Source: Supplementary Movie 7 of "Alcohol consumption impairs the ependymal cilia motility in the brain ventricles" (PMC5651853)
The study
The authors film motile cilia on ependymal cells lining the brain ventricles in fresh brain slices. They sort the cilia into types by beating frequency and beating angle, and test what ethanol, applied to slices or given orally to rats, does to beating.

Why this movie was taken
It is a control for the oral ethanol experiment. Two-month-old Wistar rats received water by oral gavage for seven days, then the brain was dissected and ependymal cilia of the lateral ventricle were filmed. The printed label reads "LV_TypeI_Control" (lateral ventricle, type I cilia, control). Single panel, differential interference contrast (DIC), no fluorescent marker; methods give a 60x oil objective and a chamber at 37 °C. Captured at 200 frames per second; the file has 187 frames. The printed clock runs from 00:00 to 00:29, units not stated. No scale bar. Contrast and texture differ between the first and last frames; the paper does not explain this. File order and label point to Movie 7, but the label does not name the species.

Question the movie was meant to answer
How do these cilia move in a water-treated animal, how often do they beat and through what angle?

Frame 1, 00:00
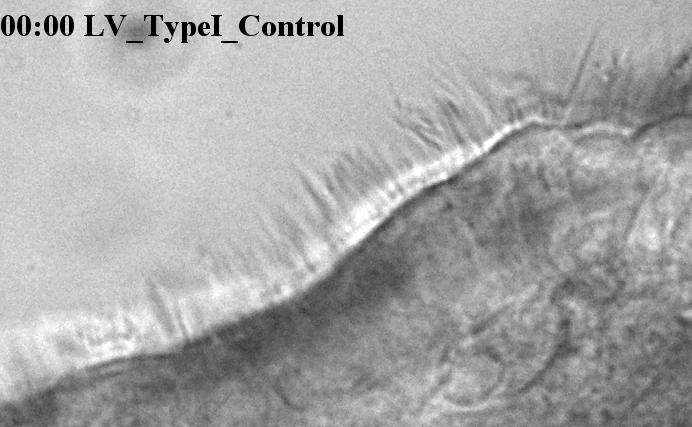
This is the wall of a rat lateral ventricle in side view: ependymal cells form the sheet bordering the tissue, and their motile cilia project into the fluid-filled lumen. Each mature ependymal cell typically carries a tuft of tens of cilia, each rooted in a basal body and built on a 9+2 microtubule axoneme. From other work, dynein arms burn ATP to slide neighbouring doublets, and the axoneme's linkages turn that sliding into bending. Basal bodies aligned across the sheet give the strokes a shared direction, so beating moves cerebrospinal fluid along the wall. The experiment asks how fast and through what angle type I cilia beat after a week of water gavage, the baseline against which oral ethanol is judged.

The ependymal border looks continuous and still carries cilia along most of its length, so the slice has kept its ciliated surface. Many cilia on the slope stand fairly straight and lean the same way, while those in the tuft nearer the crest lie at different angles, some crossing, and a long one at the crest tilts the opposite way. That spread probably reflects cilia caught at different phases of their stroke, but fixed differences in orientation or overlap through the slice's depth could produce it too. One still frame cannot show beating.

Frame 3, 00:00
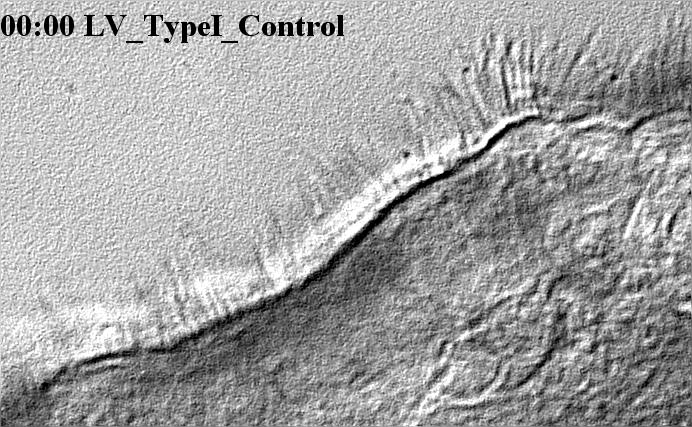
The ependymal cilia are beating: those near the crest take up a new arrangement while the cell border and underlying tissue hold their place, so the tissue is not carrying them along. The crest tuft, earlier crossed and low, now stands as a dense fan, nearly upright at the crest and leaning progressively further downslope. This supports the earlier idea that the spread of angles was partly stroke phase. Dynein-driven doublet sliding, switching sides within each axoneme, is the probable engine. The graded lean could mean that neighbours, coupled through the fluid, beat slightly out of phase, though differing basal orientations would also produce a fan.

The long cilium tilted the other way at the crest is still seen one frame on but is not resolved once the fan stands, so its tilt was more likely a moment in its beat than a fixed orientation. Midslope cilia look fainter, but the image contrast also changed, so this does not show cilia lost or stopped. Frequency and full beating angle need a followed cycle.

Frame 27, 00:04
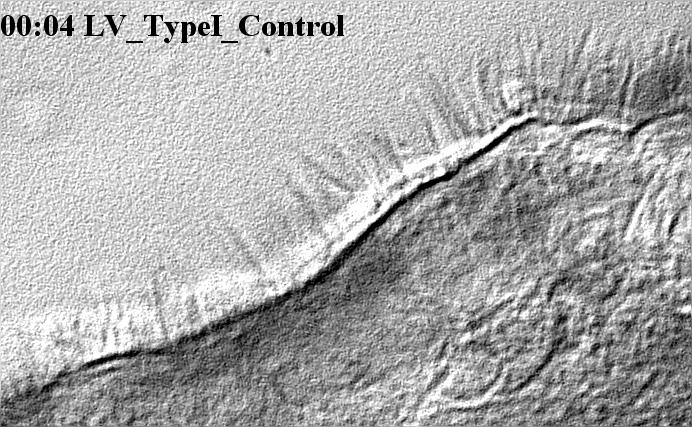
The crest cilia run through about nine beats in this interval. Their tuft stands as a fan, folds low and stands again every two to three frames, always above the same stretch of cell border, as expected of bends generated within axonemes rooted at fixed basal bodies. If every frame was kept at 200 per second, upright postures recur about every 13 ms, near 75 Hz. This is provisional, because each beat is seen fewer than three times and the frame spacing is not independently shown; now the fan is only partly resolved.

The midslope tuft behaves quite differently. Its cilia keep a raised, hooked posture through several crest beats and only at the end open into longer, leaning shafts. They are either beating far more slowly or being sampled close to once per beat, and their earlier faintness was not loss of cilia.

A ringed body roughly as wide as a cilium is long, perhaps a blood cell, appears in the lumen for a single frame. Beside beating rat ependymal cilia elsewhere the medium moved at only about 20 µm per second (PMC10442439), so a body that vanishes in 5 ms points to much faster bath flow or to missing frames.

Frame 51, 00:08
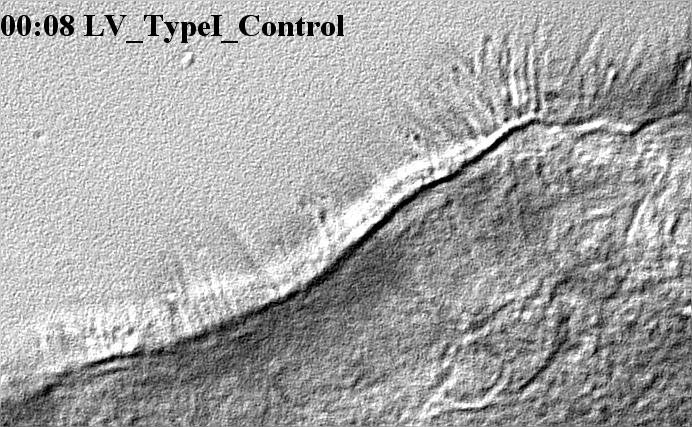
The crest cilia keep a very regular beat: the tuft folds low over its cell border and rises into a fan every two to three frames, about nine times in this interval, and is now upright again. Almost the same upright posture returns every eight frames, which is three beats in 40 ms, or 75 Hz, if all frames were kept at 200 per second. Some folded cilia are hooked while the raised ones are straighter, as expected if dynein activity switches around the axoneme to make a stroke and a bent return. The folded shafts are poorly resolved from the side, so the full beating angle cannot be read.

The midslope cilia do not follow this rhythm. They stay long and leaning through many crest beats, then gradually sink from view, so their timing is neither matched nor opposite to the crest: it is far slower as sampled here. A slow beat is the simplest reading if frames are truly 5 ms apart.

Other rounded bodies appear in the lumen for a frame and are gone in the next, so their paths and speeds cannot be followed.

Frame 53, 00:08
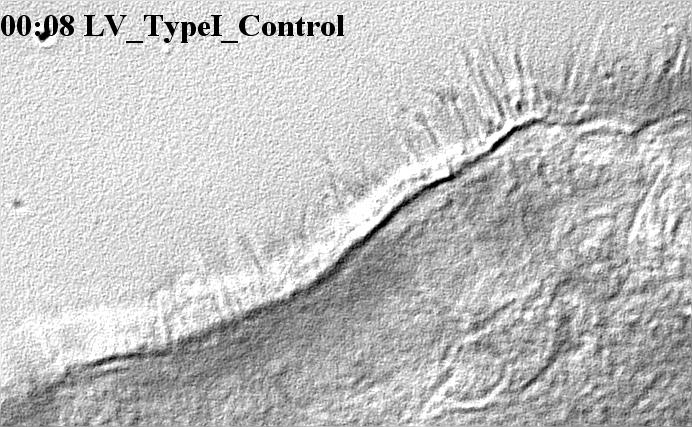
The crest cilia go through most of a beat in two frames: they leave their upright posture, fold, and then stand again as shafts leaning further downslope, while their cell border stays put. Midway, most of the tuft is hard to resolve and only one long, straight cilium stands out at the crest, probably because the others are bent low, sweeping quickly or out of the focal plane. At 75 Hz, 10 ms covers three quarters of a beat, so the later lean is a recovered posture rather than the end of a single slow swing.

Just downslope, several cilia now carry bent tips while crest cilia are nearly straight. Adjacent cilia are thus probably at different points of the dynein-driven bend cycle, which favours a local phase lag over a purely fixed fan. This short stretch cannot show a travelling wave, or which direction is the power stroke.

Several rounded bodies appear in the lumen and most are gone one frame later. Fast flow fits, but vertical drift or skipped frames could also explain it, so I would not derive a speed.

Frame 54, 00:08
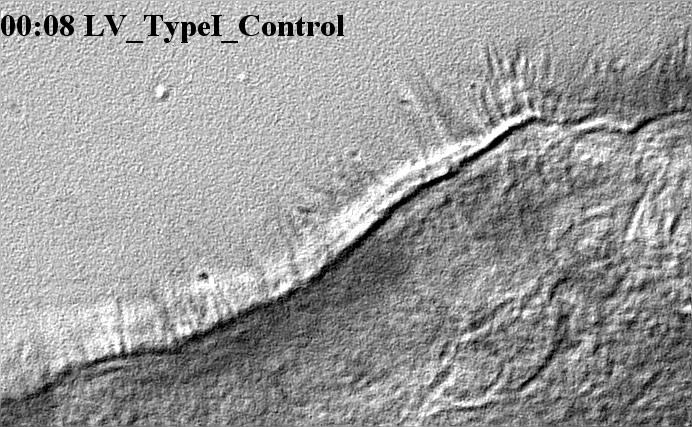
The ependymal cilia have moved on in their beat, and different stretches of the wall do so differently. Crest cilia swing back from their downslope lean into a shorter, more upright tuft with curved shafts, while the cell border below barely moves. Just downslope, the row with bent tips is no longer resolved, leaving a few long, faint cilia still leaning. Further down, cilia that were tilted or blurred now stand nearly straight.

Because these groups change posture separately, local phase differences explain more of the fan than fixed basal orientation does. The curved crest shafts suggest dynein activity is redistributing within the axonemes to reverse the bend, but foreshortening out of the side-view plane could also shorten and curve them. The unresolved row is probably moving fast or out of focus, not lost.

These are adjacent frames, 5 ms apart if none was dropped. That is a little over a third of a 75 Hz beat, enough for this change of posture, but it does not refine the rate, and the stroke direction remains undetermined.

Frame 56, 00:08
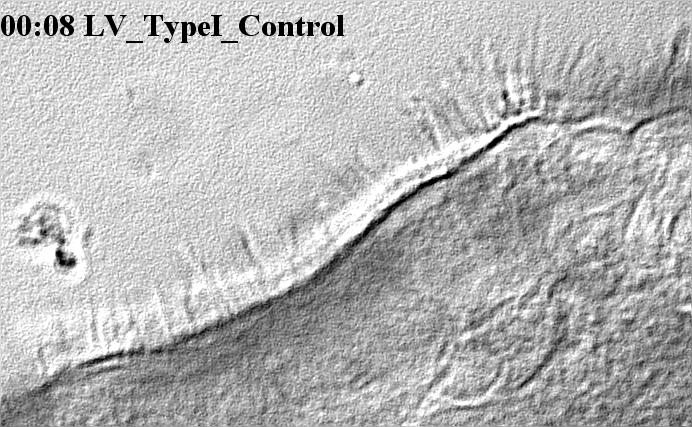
The ependymal cilia run through a fold and recovery near the crest. The short, upright tuft drops into a low bundle while the cilia just downslope stay long and straight. The crest then stands up again as a fuller fan, and those downslope neighbours now carry hooked tips. Straight and bent shafts thus trade places between adjacent groups, supporting a local phase difference, with dynein activity probably shifting around each axoneme to alternate the bends. Cilia low on the slope also go from upright to bent and poorly resolved, then upright again.

If every frame was kept, this took about 10 ms, three quarters of a 75 Hz beat, which suits the rate inferred from the repeated postures. Dropped frames would lower that rate and cannot be excluded here.

A ragged clump, probably debris or cells shed from the slice, appears in the lumen between adjacent frames. Fast flow, entry into focus or a gap in recording could explain it, so it gives no flow speed.

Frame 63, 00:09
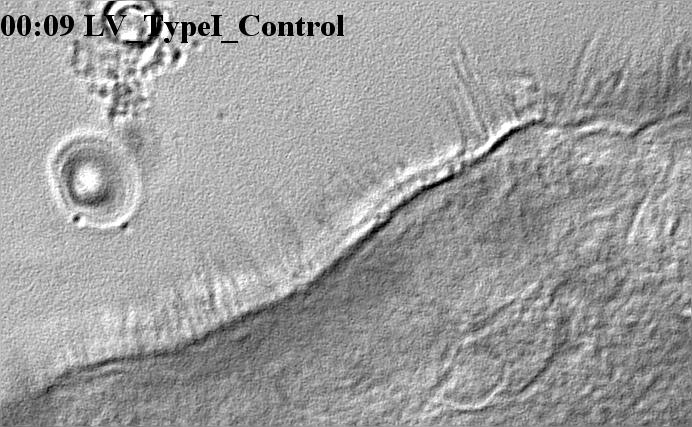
The crest cilia run through two to three beats. The tuft folds beside long, straight neighbours just downslope, rises into a tall upright fan, folds again, rises once more and is now low and hooked, with those neighbours again long and leaning. The downslope group thus tends to extend as the crest folds, consistent with dynein-driven bend cycles offset between adjacent cilia. Successive folds are three frames apart, or 15 ms if every frame was kept. That would be 67 Hz if the postures matched exactly, and a little more because each repeat arrives slightly further round its cycle, so it agrees with about 75 Hz. With fewer than three views per beat, the relative speed of rise and fall cannot be judged and the power stroke stays unidentified.

Lower on the slope, cilia alternately sharpen and blur out of step with the crest, so any coordination is local.

A large ringed cell, probably detached or from blood, and a clump appear in the lumen within one frame. Contrast drops simultaneously, probably from display rescaling, so the fainter cilia are not evidence of weaker beating.

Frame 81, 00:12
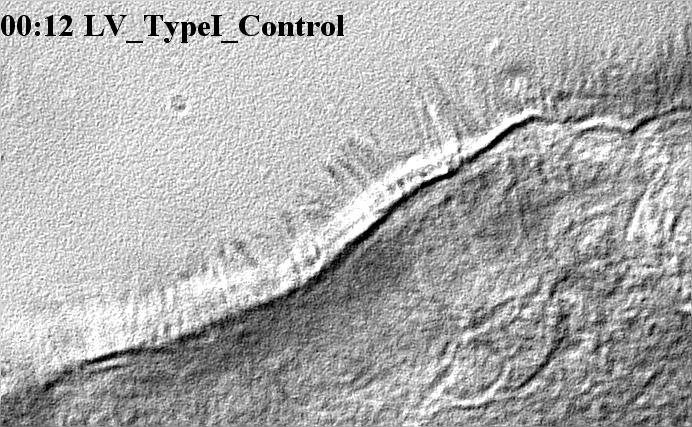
The crest cilia keep beating through six or seven cycles, alternating between a downslope-leaning or upright fan and a low, hooked tuft every two to three frames, and are now folded. As they fold, the cilia just downslope stand long, so the two groups are again offset in their probably dynein-driven bend cycles. The spacing of the folds still suits about 75 Hz if every frame was kept. Intervals that look like 30 ms or longer between similar fans arise because successive views fall at different points of the beat, so they do not show an irregular rhythm, and they cannot say whether the fall is slower than the rise.

The midslope tuft stays low and hard to resolve through nearly all of these crest beats, then rises as distinct shafts with hooked tips. That single change over more than ten frames again marks a much slower rhythm there, or one sampled close to once per beat.

The ringed cell and clump leave together as contrast returns, which supports display rescaling. The cilia beat on after they pass, with no visible sign of damage or arrest.

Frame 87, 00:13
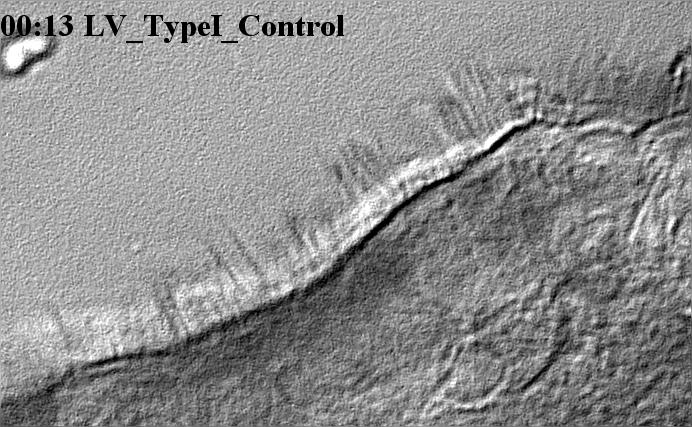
The crest cilia go through about two quick beats: folded and hooked, up into a tall fan, curving down into a hooked tuft, then up and down again. The matching folds are about 15 ms apart if every frame was kept, suggesting 67 Hz or slightly more, since the last tuft is somewhat further through its fold than the first. That agrees with about 75 Hz. With fewer than three views per beat, neither the bending angle nor the power stroke is well resolved.

The midslope tuft meanwhile keeps almost the same raised, hooked posture, so it is not sharing the crest's beat.

On the lower slope, long, extended cilia appear successively closer to the crest, then reappear further downslope as the crest stands again. A metachronal wave, with neighbouring axonemes beating in sequence through fluid coupling, could look like this. So could separate groups beating at slightly different rates, and sparse sampling can reverse the apparent direction, so I would not assign a wave.

A bright clump enters as contrast drops again, so the changed shading says nothing about beat strength.

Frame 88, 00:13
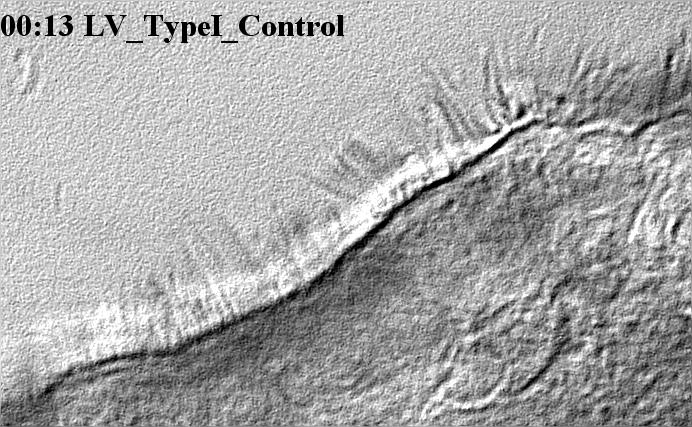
The ependymal cilia on both sides of the crest have changed phase together with their neighbours, but not in unison. The low, hooked crest tuft now stands as long, gently curved shafts, while the tall group just downslope has shortened and curved, repeating the exchange seen before. Beyond the crest, cilia that were low or poorly resolved also stand up, so beating extends to that side of the wall. The midslope tuft, by contrast, holds its raised, hooked posture almost unchanged while the crest goes through a third of a beat, so its axonemes are bending much more slowly, or are being caught near the same point of each beat.

On the lower slope, the separate long shafts give way to a faint, closely packed row, more likely sweeping quickly or out of focus than lost. No displaced crest of extended cilia can be followed there, so this pair adds no support for a metachronal wave. These are adjacent frames, so they cannot refine the provisional 75 Hz.

The bright clump is replaced by a faint, elongated body as contrast returns, again fitting display rescaling.

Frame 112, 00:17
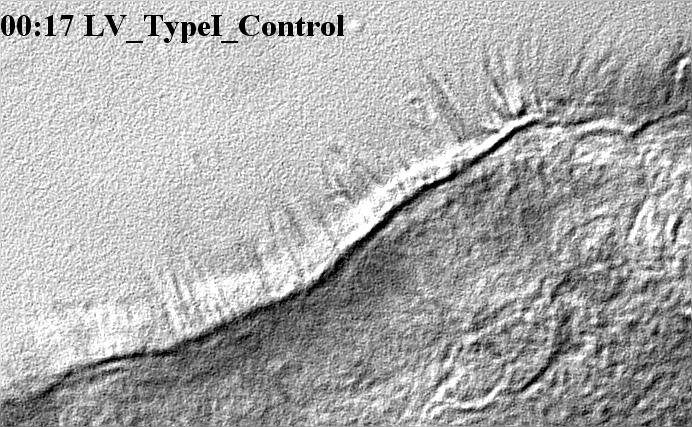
The crest cilia beat steadily, folding and rising about nine times while their cell border holds still. Three beats fill eight frames, 40 ms if every frame was kept, so the same postures return every eight frames and the views in between catch the other parts of the cycle. That is 75 Hz; a steady 25 Hz would not fold and refold every two to three frames, and a steady 67 Hz would not return so exactly.

In several of the crest's folds, long shafts stand just beyond the crest, so the phase offset between neighbouring groups extends to that side too.

The midslope tuft goes through just one slow sequence in the same time: hooked and raised, then opened into long splayed shafts, then low and unresolved, and now hooked again. The order resembles a beat cycle slowed more than tenfold. Its axonemes may really be beating at only a few cycles per second, or its rate may be hidden by the sampling. No ordered wave can be followed. Small bodies come and go in the lumen without visibly interrupting the beat.

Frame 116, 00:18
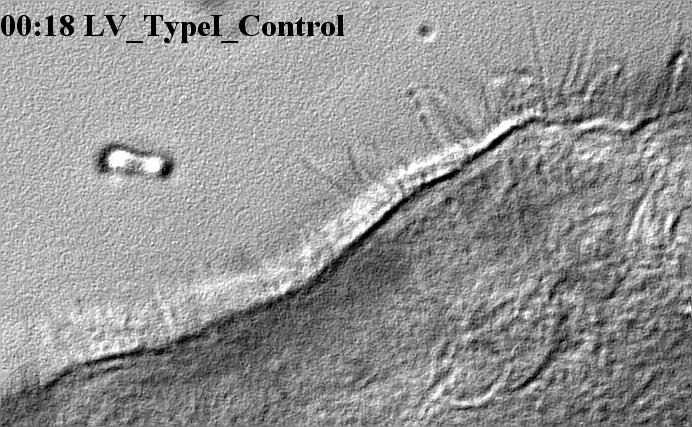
The crest cilia beat on but not as one unit. They gather into a dense, downslope-leaning fan, partly break up into a few long shafts beside hooked ones, rise into a tall, gently curved fan, then fold into a low, hooked tuft while one long cilium stays upright beside it. Neighbouring axonemes there are thus probably at different points of the dynein-driven bend cycle. The two fans are 10 ms apart if every frame was kept, but differ in height and curvature, so they need not be the same phase and do not refine my provisional 75 Hz.

The hooked midslope tuft ends as a few thin, splayed shafts leaning downslope. Lower down, distinct cilia reappear in scattered places without steady progression, giving no support for a metachronal wave.

A two-lobed body about as long as a cilium, perhaps an edge-on red blood cell, enters abruptly. Contrast drops with it, so the fainter lower row does not show weaker beating.

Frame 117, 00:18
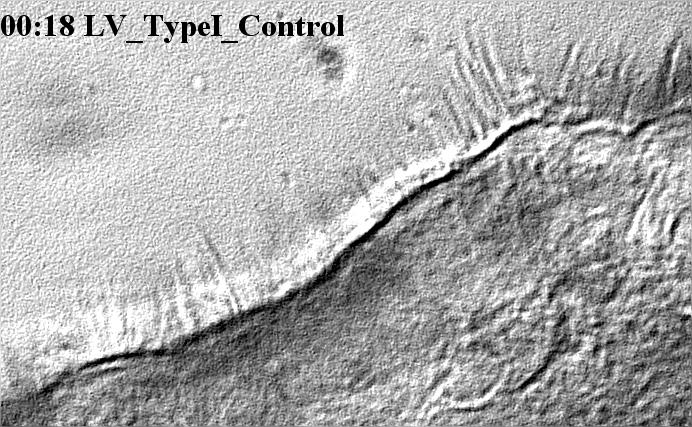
The crest cilia recover from their fold: the hooked shafts just downslope of the crest are replaced by a dense fan of long, nearly straight ones leaning downslope, above an unmoved cell border. Beyond the crest, looped cilia also straighten, so both sides are extended in this view; a single step of about a third of a beat cannot show whether the offset seen across the crest has changed. Dynein-driven sliding has probably shifted within these axonemes from a bent to an extended phase.

The midslope tuft does the reverse, its splayed shafts giving way to a low, poorly resolved fringe, probably folded, moving fast or out of focus. This again argues for loose coupling along the wall. Lower down, a few long cilia now stand clear of the row; returning contrast helps reveal them, so they do not show stronger beating.

The two-lobed body is gone and faint, defocused bodies occupy the lumen. These are adjacent frames, so the provisional 75 Hz is neither strengthened nor weakened.

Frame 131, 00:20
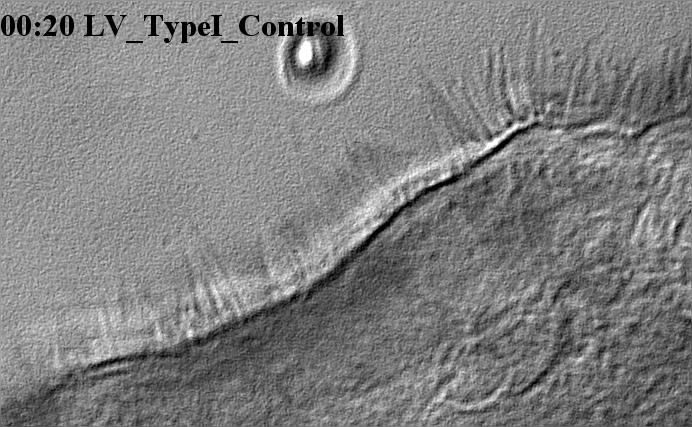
The crest cilia fold and stand again about five times while their cell border holds still. The dense fan collapses to a hooked tuft with a few long shafts just downslope, recovers, and repeats this every two to three frames, ending as a broad fan. This is the same rhythm as before, about 75 Hz if every frame was kept; a beat near 40 Hz would not fold so often. Dynein-driven bending probably underlies each fold and recovery.

The midslope tuft makes only one change in that time: it lies low at first, then rises into a hooked posture that lasts through several crest beats. On the lower slope, clear, extended cilia first appear successively nearer the crest, then in scattered places. A metachronal wave could begin this way, but sparse sampling or groups with different rates could mimic it, so it stays unproven.

Contrast drops with a bright ringed body but not with the preceding twisted clump, so only some passing bodies seem to trigger rescaling; the fainter lower cilia are not beating more weakly.

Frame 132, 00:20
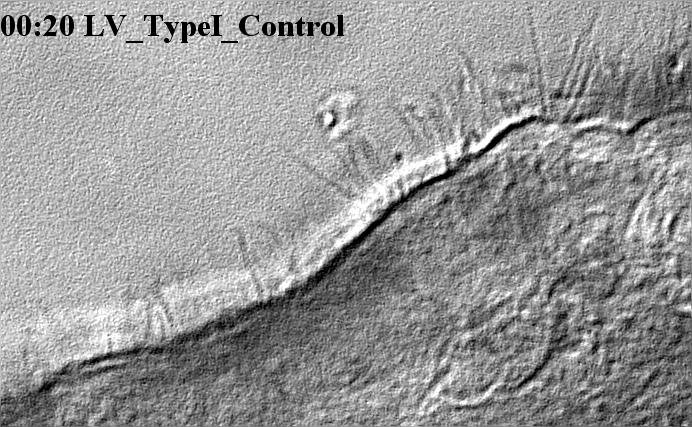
The crest cilia leave their extended posture. Their broad fan gives way to a low, looped tuft, while several long shafts with hooked tips stand just downslope and others beyond the crest tilt away from the slope. The cell border keeps its place, so dynein-driven bending, out of step between neighbouring groups, remains the likely cause. The opposite tilts across the crest may partly reflect the curvature of the wall, since cilia project outward from their own cells.

Midslope, the hooked tuft keeps its posture while the crest folds, and returning contrast makes its shafts easier to see. On the lower slope, however, the distinct cluster dissolves into a pale band with only a few resolved cilia despite the stronger contrast. Those cilia have therefore probably entered a faster or out-of-focus phase. Clear cilia thus appear nearer the crest, as a metachronal wave would predict, but two views cannot establish one or its direction.

These are adjacent frames, so the provisional 75 Hz is not refined. The ringed body is replaced by a smaller, irregular one, whose identity is uncertain.

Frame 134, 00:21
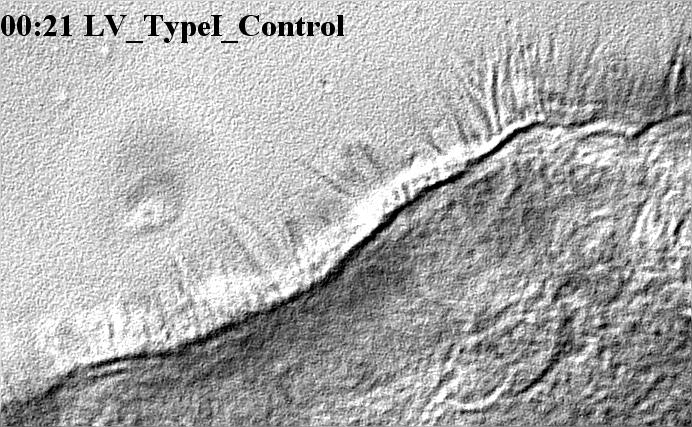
The crest cilia recover from their fold in two frames, about 10 ms if every frame was kept. The low, looped tuft is largely straightened after the first step, with hooks left mainly on its downslope side, and then stands as a tall, gently curved fan. Dynein-driven bends probably run out toward the tips as these axonemes extend. At 75 Hz the two steps cover three quarters of a beat, which suits this recovery, though two steps alone cannot fix the rate. Beyond the crest, tilted shafts shorten and then stand up again.

The midslope tuft stays raised with hooked tips throughout, so it remains out of step and far slower than the crest as sampled here.

On the lower slope, a row of distinct cilia emerges from the pale band; next its upper part blurs while resolved cilia reach further downslope. This contradicts the upslope shift suggested earlier, weakening the case for a metachronal wave with a readable direction. A large defocused body enters as the shading brightens, so cilium visibility is no measure of beat strength.

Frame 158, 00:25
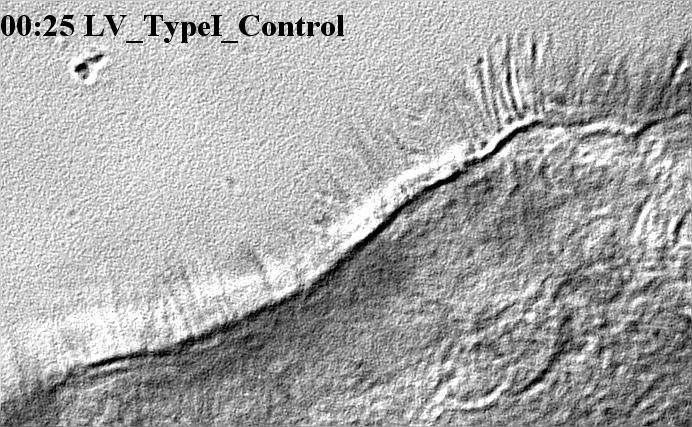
The crest cilia beat very steadily, going from a tall, gently curved fan to a low, hooked tuft and back about nine times while their cell border stays put. Many folds come with long shafts leaning downslope beside the tuft. These are probably neighbours half a beat out of step, though some may be crest cilia at the other end of their swing.

Similar upright fans recur every eight frames, 40 ms and three beats if every frame was kept, without visible drift. Steady beating at 40, 50, 67 or 80 Hz should not repeat so cleanly, so about 75 Hz fits best, though it remains undersampled and depends on the frame spacing.

The midslope tuft passes through a single slow sequence meanwhile, from hooked to long and splayed to faint, thin shafts. Its timing is therefore not just offset from the crest but far slower as sampled. Lower down, distinct cilia appear in shifting places with no steady progression, again giving no readable metachronal wave. Bodies pass through the lumen without visibly interrupting the beat.

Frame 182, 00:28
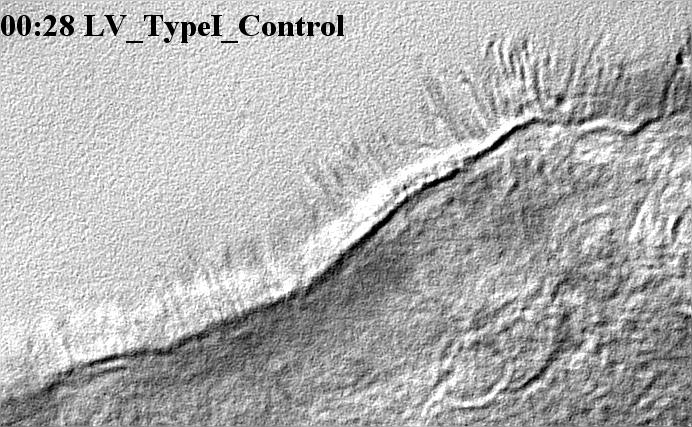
The crest cilia still beat fast and regularly, through about nine more cycles without losing their rhythm. Their fan drops into a low tuft with long shafts leaning downslope, rises and folds again, and now stands as a tall fan with curved tips beside long, straight shafts downslope. In one view several crest shafts stand tall over hooked neighbours where a fold might be expected. The crest's timing there stays within about a tenth of a beat of the same 75 Hz rhythm, so this reflects the exact moment sampled or local differences between axonemes, rather than a slip in frequency.

The midslope cilia pass from thin, faint shafts to an unresolved fringe, then hooked, then splayed with bent tips. This is one slow turn in the time of about nine crest beats, so their dynein-driven cycle is not tied to the crest's. Lower down, resolved cilia come and go without ordered progression. Two ringed bodies, possibly red blood cells, appear without stopping the beat. The water-gavage cilia thus remain active late in the clip, though their full beating angle remains unmeasured.

